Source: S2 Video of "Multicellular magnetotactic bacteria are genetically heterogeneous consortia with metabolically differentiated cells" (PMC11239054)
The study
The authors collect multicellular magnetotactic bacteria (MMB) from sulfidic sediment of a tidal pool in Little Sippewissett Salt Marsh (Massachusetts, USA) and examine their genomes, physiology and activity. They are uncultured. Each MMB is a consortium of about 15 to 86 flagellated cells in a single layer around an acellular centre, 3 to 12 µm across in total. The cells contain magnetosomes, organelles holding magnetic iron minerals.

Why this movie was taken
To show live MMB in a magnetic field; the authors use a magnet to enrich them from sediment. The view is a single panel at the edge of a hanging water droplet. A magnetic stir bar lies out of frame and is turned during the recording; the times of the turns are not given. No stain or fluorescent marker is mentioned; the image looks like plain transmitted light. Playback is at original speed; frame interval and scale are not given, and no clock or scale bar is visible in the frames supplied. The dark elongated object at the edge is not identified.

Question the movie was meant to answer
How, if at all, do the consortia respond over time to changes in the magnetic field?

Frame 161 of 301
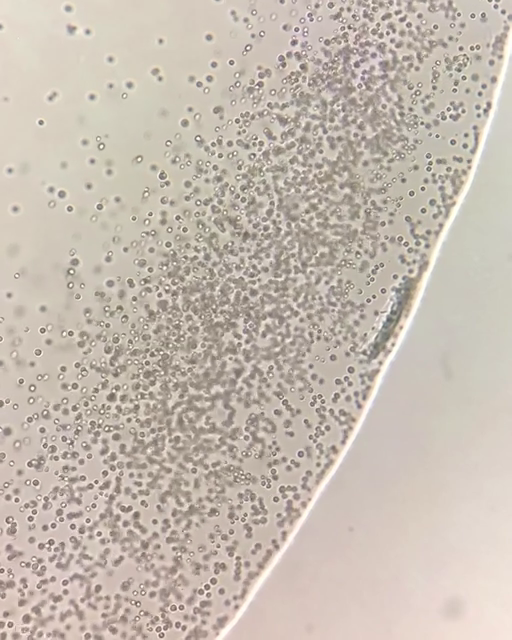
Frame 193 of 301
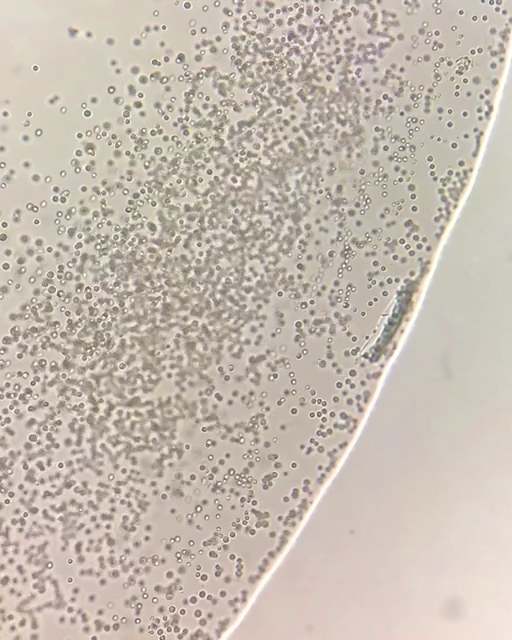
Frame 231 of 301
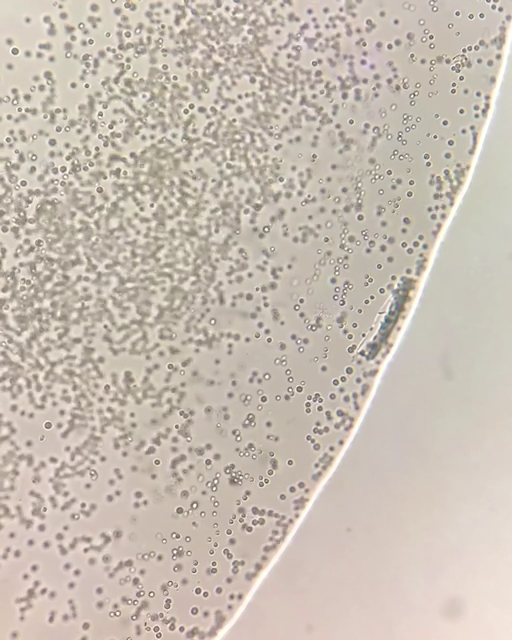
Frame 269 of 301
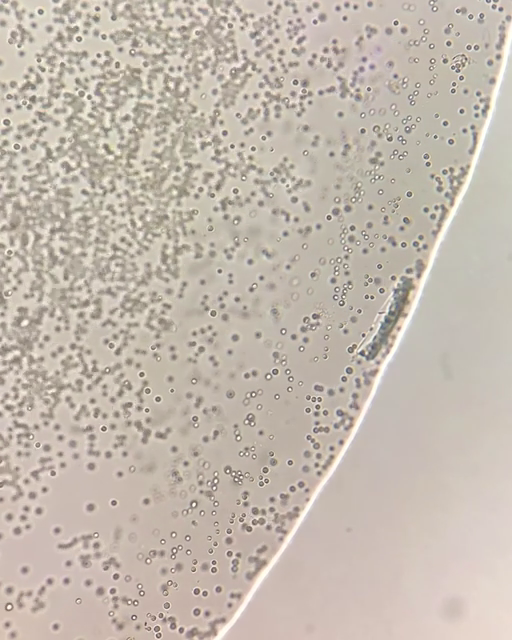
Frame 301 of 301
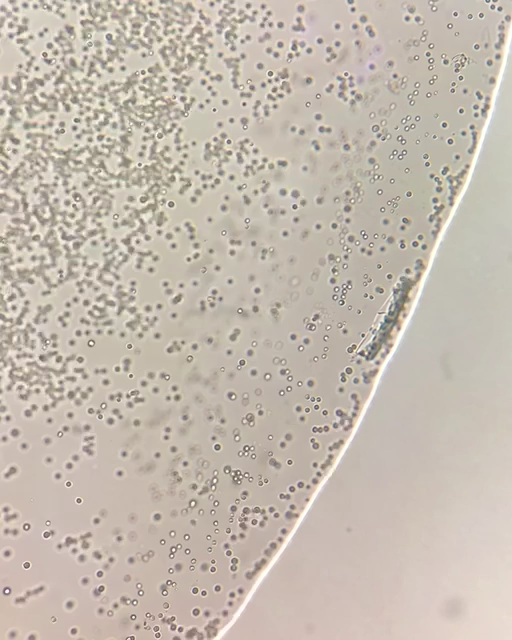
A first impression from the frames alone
A patch of fine granules, much smaller than a consortium, appears among retained consortia: possible disassembly of a consortium. Seen: in the close-ups a tight patch of tiny specks becomes recognisable around frames 206-215 beside a cluster of round bodies. It stays in place through most later close-ups and looks fainter by frame 301. No such patch is evident in earlier close-ups, but crowded swimmers could have hidden it. Established: multicellular magnetotactic bacteria can come apart under stress, and their separated cells lose motility and viability. Inference: one stuck consortium may have broken into its cells, which would directly show the cost of losing the multicellular form. Debris uncovered as the band left is the main alternative, and the moment of break-up is not resolved.

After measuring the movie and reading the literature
Specks beside the bacteria were already there
One small patch of tiny specks that seemed to appear beside multicellular magnetic bacteria was already at the same spot about 17 to 25 frames before it was noticed, hidden by passing swimmers and poorly drawn by video compression, so the movie does not show a consortium falling apart there.

Multicellular magnetotactic bacteria live as consortia, and earlier work reports that when cells separate the consortium dismantles, stops swimming and dies (source introduction). The first reader asked whether a patch of tiny specks beside retained consortia was such a break-up, seen live.

First, what could not be tested or came out against my reading. The material of the specks cannot be identified: there is no scale bar, no stain, and a consortium is only five or six pixels wide. The patch does not match in frames 176-180, 184-187 or 192-195, although part of it was clear of swimmers. When it faded again at frame 184, only 1 of 9 other fixed details faded with it. There is one patch in one movie; S1 Video shows a whole tube and cannot test it.

What is seen: the patch is real, and stays in place for about 90 frames. It did not first appear at frames 198-215. With swimmers masked out, the same pattern sits at the same position in 3 of 3 frames from 181 to 183, above every comparison value from elsewhere in the droplet, and in 4 of 4 frames from 188 to 191 it exceeds the 95 percent level (displaced-template test; single spots). The reader wrote that specks present before frame 190 would refute the idea. In the frame-by-frame view, dark bodies move over the spot and aside, and none is seen to become specks.

Why it seemed to emerge late is partly inferred. Swimmers crossed the spot around frames 195-205. The background outside the droplet is redrawn every 29 or 31 frames, including at 181, when the specks become readable. Other fixed details gained contrast then in 5 of 8 sites and lost none; at 191 to 192, 7 of 8 lost contrast along with the patch. Compression therefore explains some of the comings and goings, though not clearly all. The drop at frame 301 also falls on a refresh, but 64 control sites changed less than the patch (median -0.05), so its cause is open; a single final frame cannot show dispersal.

Before frame 181 the spot is mostly covered and matches only at chance. A consortium that came apart earlier, perhaps before recording, remains possible at about 5 percent, and would be an instance of something already reported. The source paper does not mention the specks in the passages read, and the figures viewed do not show them.

Conclusion: the live break-up is not supported. The likeliest account is unidentified fixed material uncovered as the band left, with its apparent arrival made by occlusion and compression.

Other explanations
1. A consortium breaks up at about 198-215: contradicted by the match at 181-183, and in a frame-by-frame view of 164-213 no round body (0 seen) turns into specks. About 0.02.
2. A consortium broke up at or before 181, or before recording: cannot be excluded; the spot is covered for most earlier frames and matches only at chance. In 177-183 part of the patch area is clear background with no body on it, which speaks against a break-up there just then. Size loosely fits single cells but is non-diagnostic; 10-13 spots is below the 15-86 cells expected. About 0.05.
3. Specks carried in at about frame 181: the non-match at 176-180 allows it; the coincidence with a refresh speaks against. About 0.04.
4. Compression noise with no object: the pattern holds for about 90 frames. About 0.01.
5. Focus change: retained neighbours are almost equally sharp at 181 and 204 (12.25 and 12.06); unlikely for the onset. A small focus or light change may add to the fading at 301; untested.

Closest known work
Nearest opened: PMC11239054 (the source), which cites live-dead work showing that separated cells lose motility and die; same idea as the reader's inference, but established with stains. PMC11244792 (opened), a Primer, says removed cells die, citing Abreu 2006 Int Microbiol (not opened). PMC6142882 (opened) cites Martins 2009 for disaggregation at low salinity; different trigger. PMC11480751 (opened in part): consortia at an air-water interface, escape swims; no break-up in passages read. PMC9145555 (opened): no match. Nothing is left as new here.

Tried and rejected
Whole-patch correlation without masking rose only from about 204, because swimmers dominated it. Camera-shift-aligned search of frames 1-160: at most 0.34 (null 95% 0.31, maximum 0.50), so earlier presence is undecided; fine texture in a gap at about frames 35-48 did not match. First control search found no sites, redone in checks. Blank-area null was too lenient, replaced by in-droplet and displaced nulls. Darkest-point tracking of a nearby body jumped between bodies and is not used. A claim that the fading at 301 is purely a refresh was dropped after the 64-site control. A test of composition (dyes, higher magnification) cannot be run.

